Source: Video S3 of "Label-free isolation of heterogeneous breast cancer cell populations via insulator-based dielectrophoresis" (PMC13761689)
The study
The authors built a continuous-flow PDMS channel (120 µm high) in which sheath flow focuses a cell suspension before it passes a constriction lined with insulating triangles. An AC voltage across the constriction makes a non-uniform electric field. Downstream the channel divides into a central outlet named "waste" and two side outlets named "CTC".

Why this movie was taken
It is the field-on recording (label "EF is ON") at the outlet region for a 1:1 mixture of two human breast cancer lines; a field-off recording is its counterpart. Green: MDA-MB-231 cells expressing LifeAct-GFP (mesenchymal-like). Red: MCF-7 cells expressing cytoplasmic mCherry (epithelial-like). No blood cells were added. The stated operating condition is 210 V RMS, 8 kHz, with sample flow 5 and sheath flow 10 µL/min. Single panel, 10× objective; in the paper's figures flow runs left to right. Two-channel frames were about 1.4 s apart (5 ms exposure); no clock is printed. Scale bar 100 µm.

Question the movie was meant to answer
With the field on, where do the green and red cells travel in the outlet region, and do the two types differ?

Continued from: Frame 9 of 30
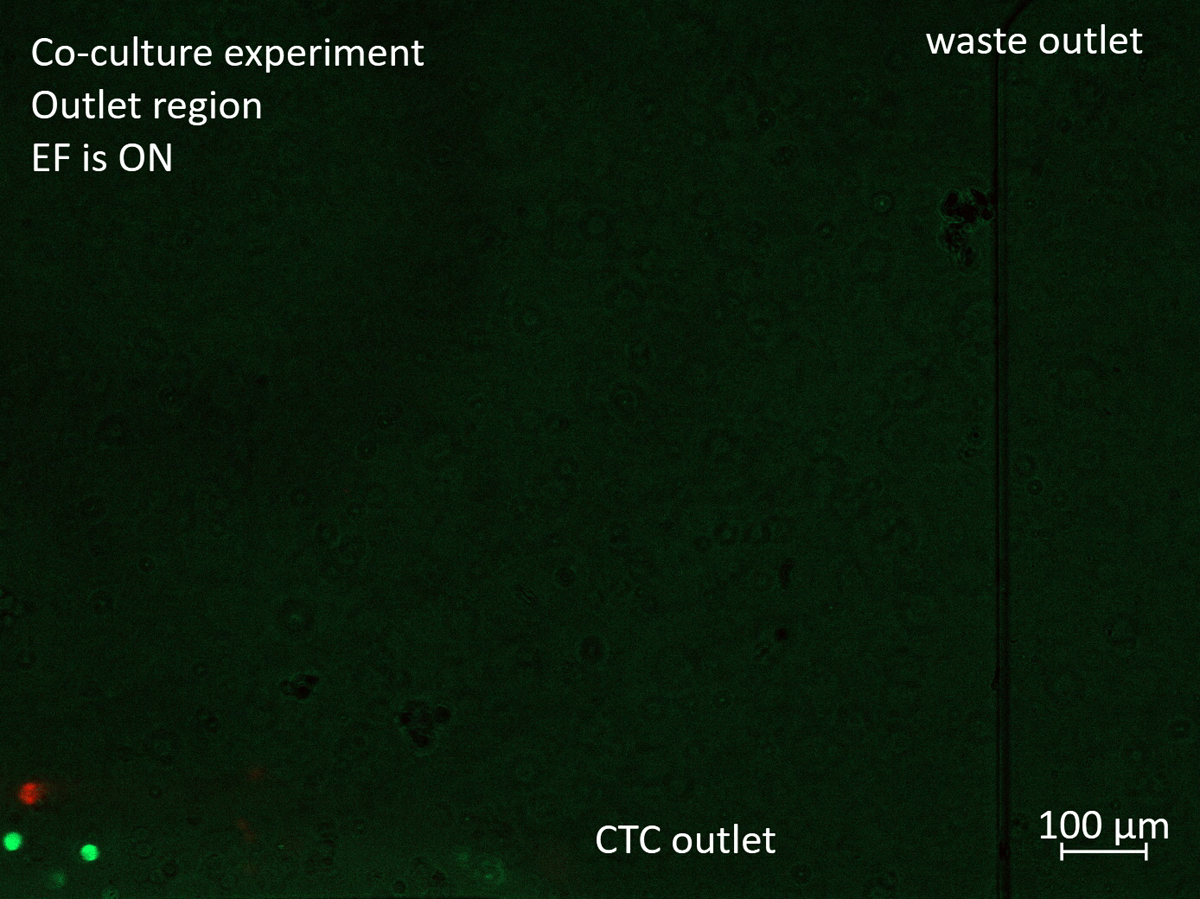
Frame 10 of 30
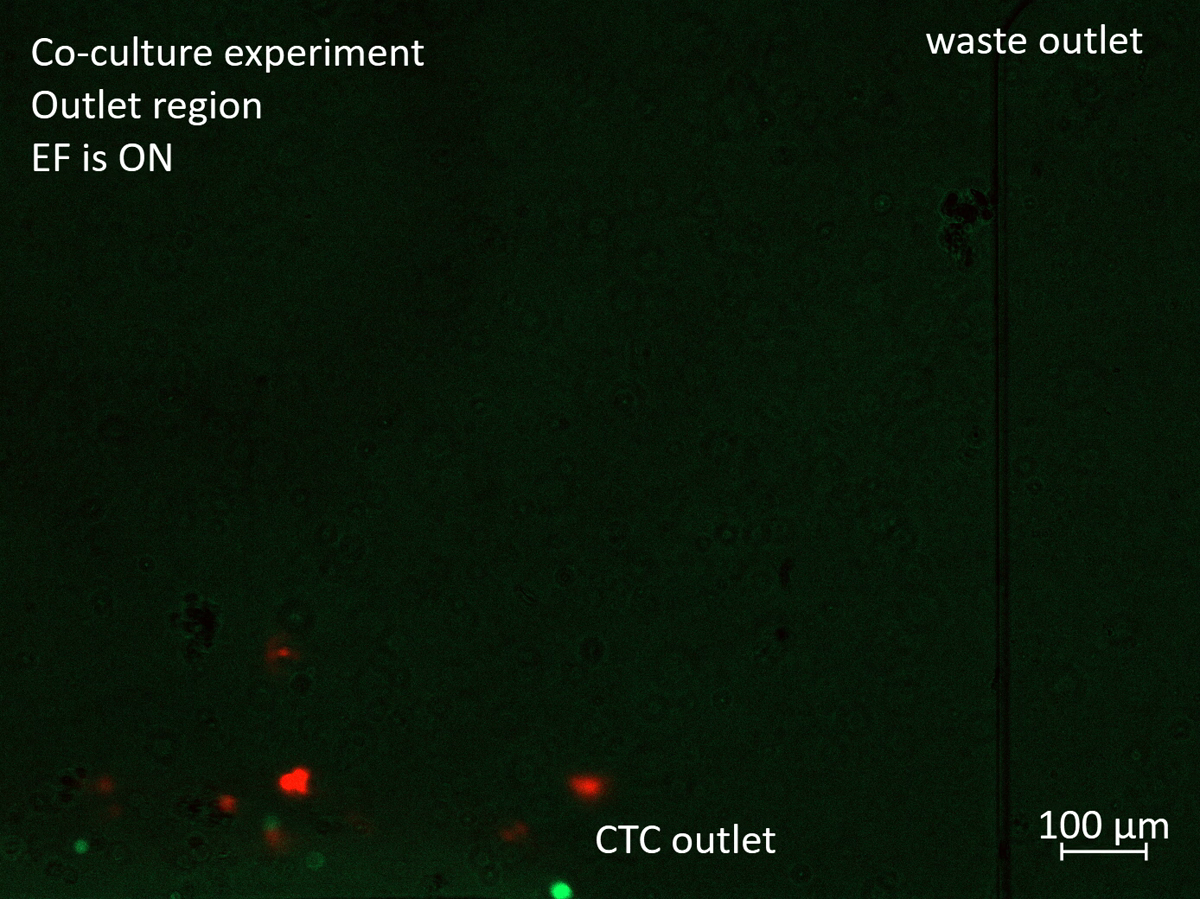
Flow delivers a larger MCF-7-rich group, and the partial offset between the lines persists. A bright MDA-MB-231 cell holds the outermost path, about 120 µm outside two bright MCF-7 bodies. Dimmer cells of both lines mix between these lanes, including a LifeAct-GFP body in the same lane as an MCF-7 body; because the two labels were recorded at different moments, their overlap does not show contact. Separation remains incomplete.

One bright MCF-7 body has three rounded lobes, about 35 µm across in all, and is probably a cohesive three-cell cluster. It runs close to the lane of the smaller MCF-7 body in frame 9, again giving no sign that added volume carries cells outward.

The innermost MCF-7 body, some 150 µm farther in, has a small mCherry core within a diffuse halo. It may be dying and leaking, though defocus could contribute.

The dark clumps seen on the CTC side in frame 9 have been replaced by others, some within the labelled band, so they are carried by flow. Their lanes and lobed form match those of the MCF-7 clusters, so they may be MCF-7 cells seen before or after their mCherry was recorded, rather than non-fluorescent debris sharing the route. No labelled cell is evident on the waste side.

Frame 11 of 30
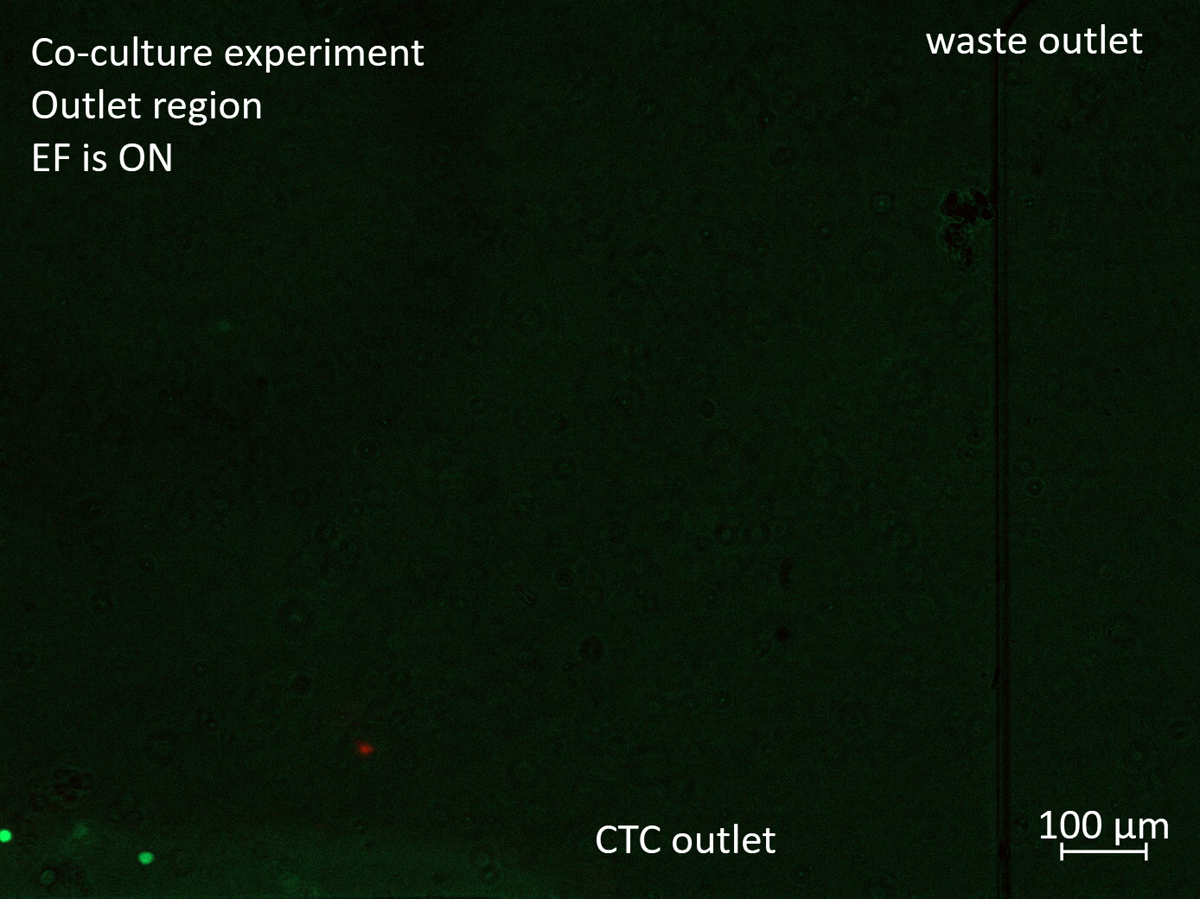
Flow clears the MCF-7-rich group and leaves a sparse, mostly MDA-MB-231 set, so the two lines arrive in uneven bursts and counts from any one frame say little about sorting. The partial offset holds: two compact LifeAct-GFP cells and a dimmer, probably defocused body keep to the outer band, while the only clear MCF-7 body runs roughly 100 to 130 µm closer to mid-channel.

This MCF-7 body is small and looks single, about the size of the MDA-MB-231 cells, so an inner path does not require clumping. If the offset is dielectrophoretic, membrane or cytoplasmic polarisation may matter more than volume here, but starting stream position could produce the same pattern.

A very faint LifeAct-GFP body now lies on the waste side, probably a fragment or a defocused cell. An unlabelled clump sits almost where one lay in frame 10, so some clumps may stick rather than all drifting through, as I implied.

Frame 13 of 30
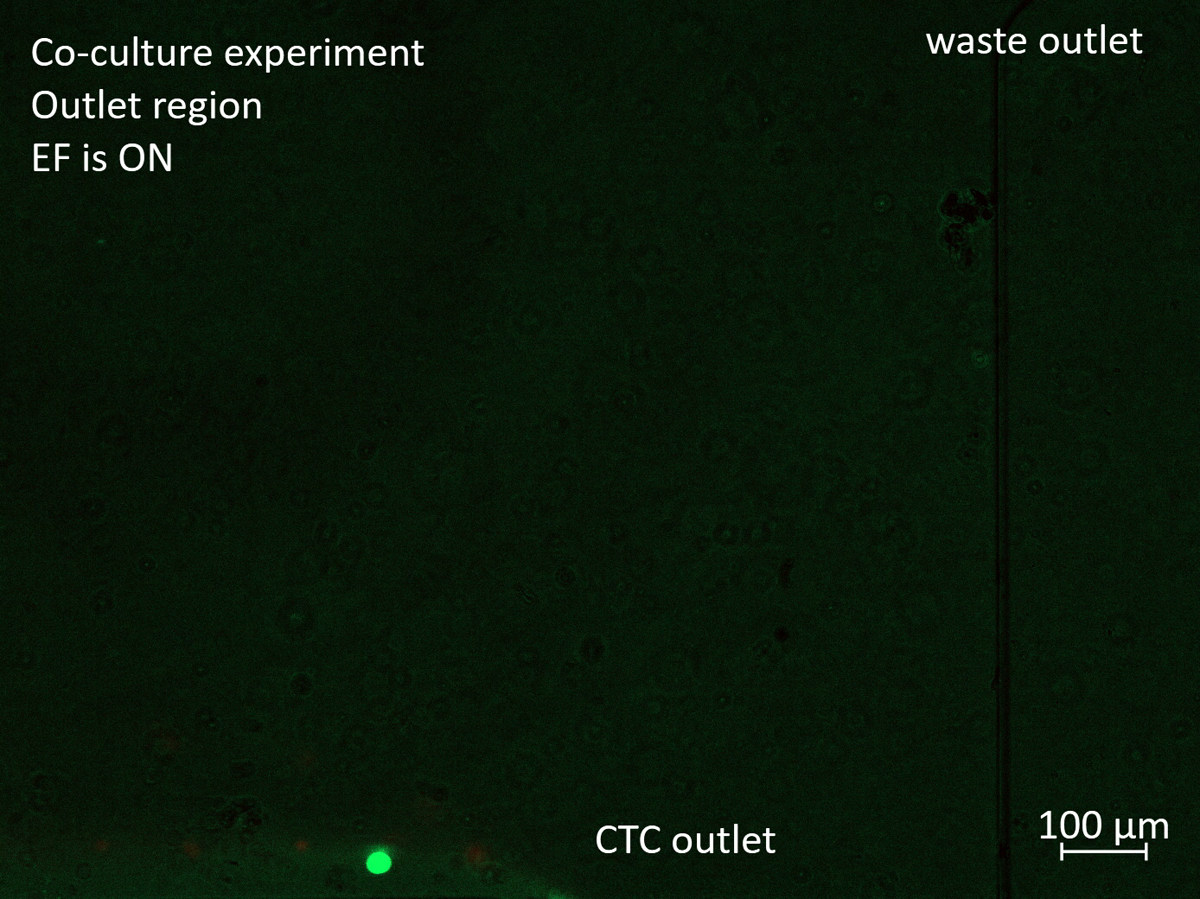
Flow brings most MCF-7 cells into the MDA-MB-231 lane, so the offset between the lines narrows and nearly closes. Four faint mCherry bodies now run within about 20 µm of the LifeAct-GFP cell's path, with only very faint patches farther inward. Their dimness could reflect defocus, low mCherry expression or leakage, but it again does not predict an inner path.

The bright MDA-MB-231 cell looks about 28 µm wide, against roughly 13 µm for those in frame 11, although glare may inflate it. It nonetheless keeps almost the same outer lane. If both sizes were deflected by the field, they may have reached a common limit set by the stream or the nearby channel wall; a shared starting position would also fit.

A diffuse glow has brightened along this outer lane over these two frames, to about one and a half times its usual level, and bends with the stream into the CTC outlet. It is absent from the field-off recording, so it is not simply fixed background. A guess is that soluble fluorescent protein leaks from cells damaged upstream; out-of-focus cells could also contribute.

The dark clump I suspected of sticking left its place, and another now lies farther downstream, so that one was drifting. A dim LifeAct-GFP body beside the dividing wall and a tiny speck on the waste side are the only other labelled material.

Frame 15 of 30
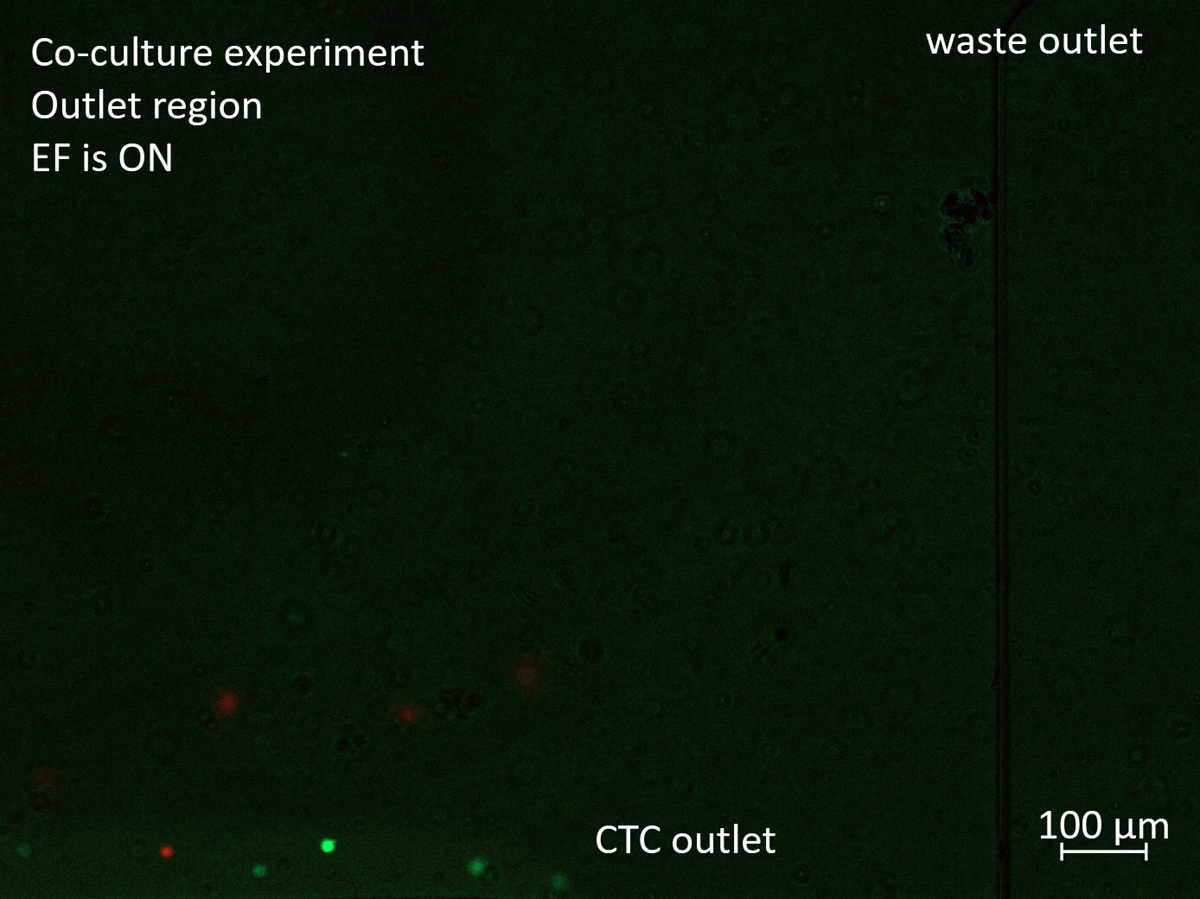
Flow delivers a burst of MDA-MB-231 cells, then a mixed group in which the two lines are far apart again, so frame 13's near-closure was brief. Three dim MCF-7 bodies now run roughly 150 to 220 µm closer to mid-channel than the LifeAct-GFP band. The sharpest, most compact MCF-7 cell, about 11 µm across, instead travels within that band.

This contrast partly revives my frame 5 link between dimness and an inner path, despite the exceptions since. The inner bodies may be leaky cells that polarise differently, or intact cells defocused at another channel height, where flow speed and time in the field would differ. Dark clumps without LifeAct-GFP travel near the same lanes; they could themselves be MCF-7 cells, so they do not show that other material shares the inner path.

In the preceding burst, one bright MDA-MB-231 cell ran some 50 µm inward of its neighbours and of the brightest MCF-7 body, so "confined to the outer band" at frame 6 was too strong. No labelled cell is evident on the waste side.

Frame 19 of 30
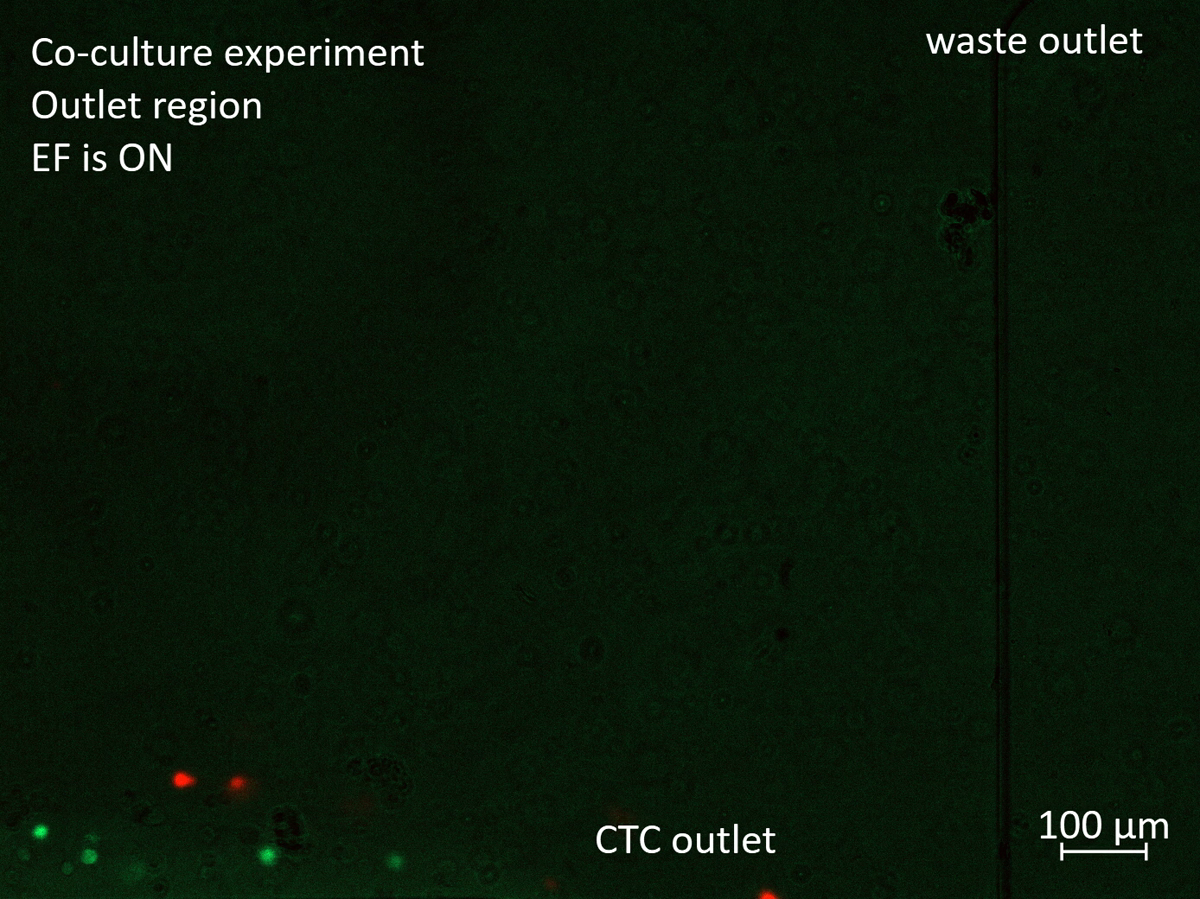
Flow carries a multicellular cluster, then two MCF-7 bodies, down the waste side during a sparse spell with few labelled cells. The cluster, about 60 µm across, is a raft of a dozen or so round bodies near 10 µm each. It has no LifeAct-GFP and was caught in transmitted light, recorded apart from mCherry, so it is probably a cohesive MCF-7 cluster, though its line is unconfirmed. The two MCF-7 bodies that follow are cell-sized, dim, about 50 µm apart and roughly 700 µm from the CTC-side cells; all are gone by the current frame.

Earlier waste-side signals were only small LifeAct-GFP bodies, so this is the clearest sign yet that MCF-7 capture is incomplete. The escape of so large a raft argues against size alone setting the route. Membrane damage, a central stream position, or a height where the field deflected them little could explain these paths; dimness alone cannot distinguish them.

The partial offset then returns: two compact, bright MCF-7 cells run about 60 to 95 µm inward of four LifeAct-GFP MDA-MB-231 cells. Their strong mCherry again weakens the link between dimness and an inner path. Another bright MCF-7 body lies farther out but well downstream, where paths probably bend toward the outlet. My earlier lane comparisons therefore needed cells at similar distances downstream.

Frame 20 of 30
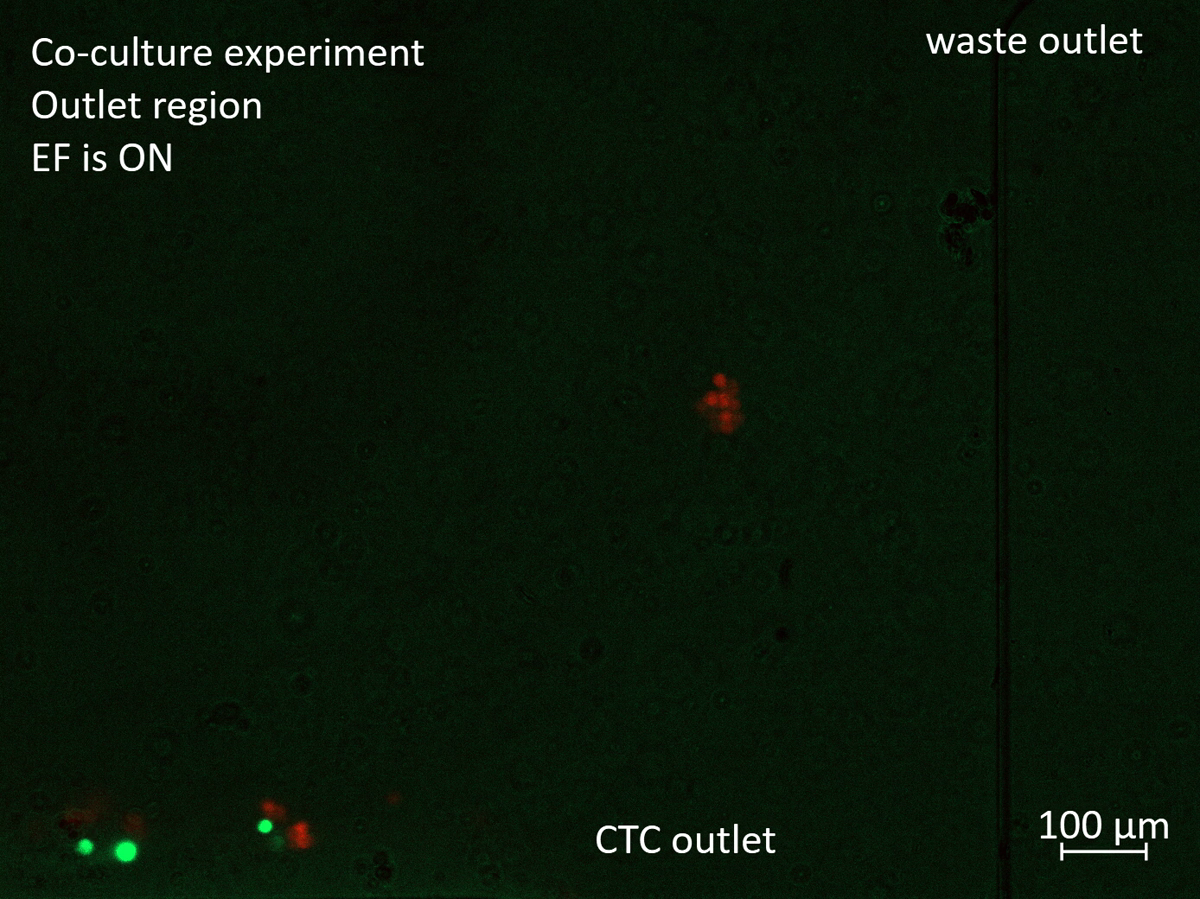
Flow carries a large MCF-7 cluster along mid-channel, roughly 480 µm inward of the CTC-side cells, with its outlet still undecided. It spans about 50 by 70 µm and its many mCherry lobes, each about 10 to 15 µm, suggest a cohesive group of small cells, although blebs of dying cells could look similar. If its cells polarised like the single ones, its volume should favour greater deflection, so its inner path is further evidence against size alone setting the route. Damaged members, a central starting position or intermittent release from the constriction could explain it.

On the CTC side, the offset narrows. MCF-7 bodies run only some 20 to 35 µm inward of nearby MDA-MB-231 lanes, and one bright LifeAct-GFP cell appears between two MCF-7 groups. That is not evidence of a mixed clump: even the large cluster leaves no silhouette in the transmitted light taken with LifeAct-GFP, so the two labels show different moments. For the same reason, diffuse mCherry over a dark clump farther upstream does not show dying cells inside it. No labelled cell is evident at the waste outlet.

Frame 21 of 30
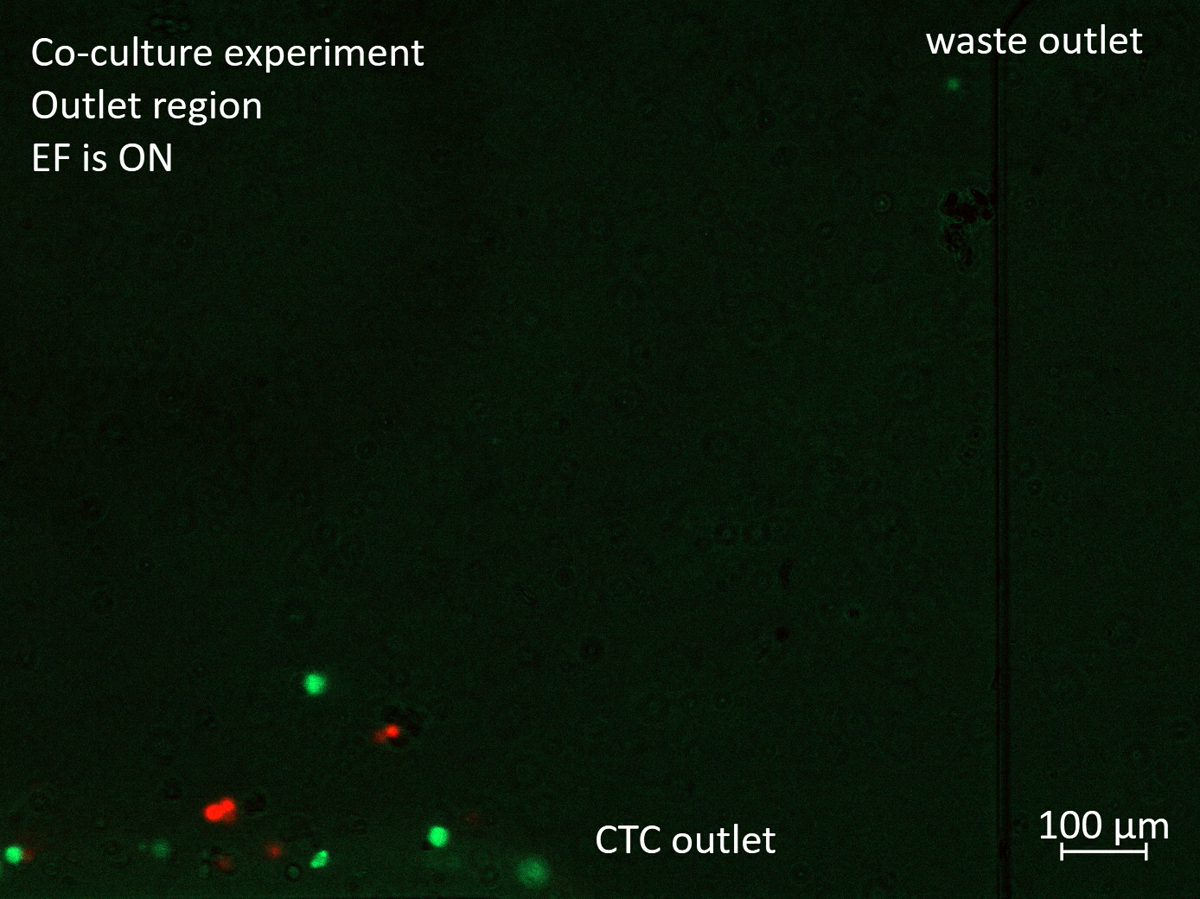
Flow brings in a group that reverses the usual offset: a bright, rounded MDA-MB-231 cell, about 20 µm across, is now the innermost labelled cell on the CTC side. It runs some 175 to 215 µm inward of the other bright LifeAct-GFP cells, and inward of both clear MCF-7 bodies. An inner path is therefore not specific to MCF-7, nor obviously to dim or clumped cells. This cell may have entered at a different stream position or height, or polarised differently; the offset between lines is at most a tendency.

A bright MCF-7 doublet, about 35 µm long, runs inward of the outer band. Farther in, an mCherry core with a dimmer lobe appears over a dark clump, but the clump was recorded at another moment, so they need not be the same object. Both fit small MCF-7 groups following a similar inner lane.

The large MCF-7 cluster has left unseen, so its outlet is unknown. A dim LifeAct-GFP body, roughly 12 µm across, lies at the waste outlet, so a small MDA-MB-231 cell or fragment probably also escapes capture.

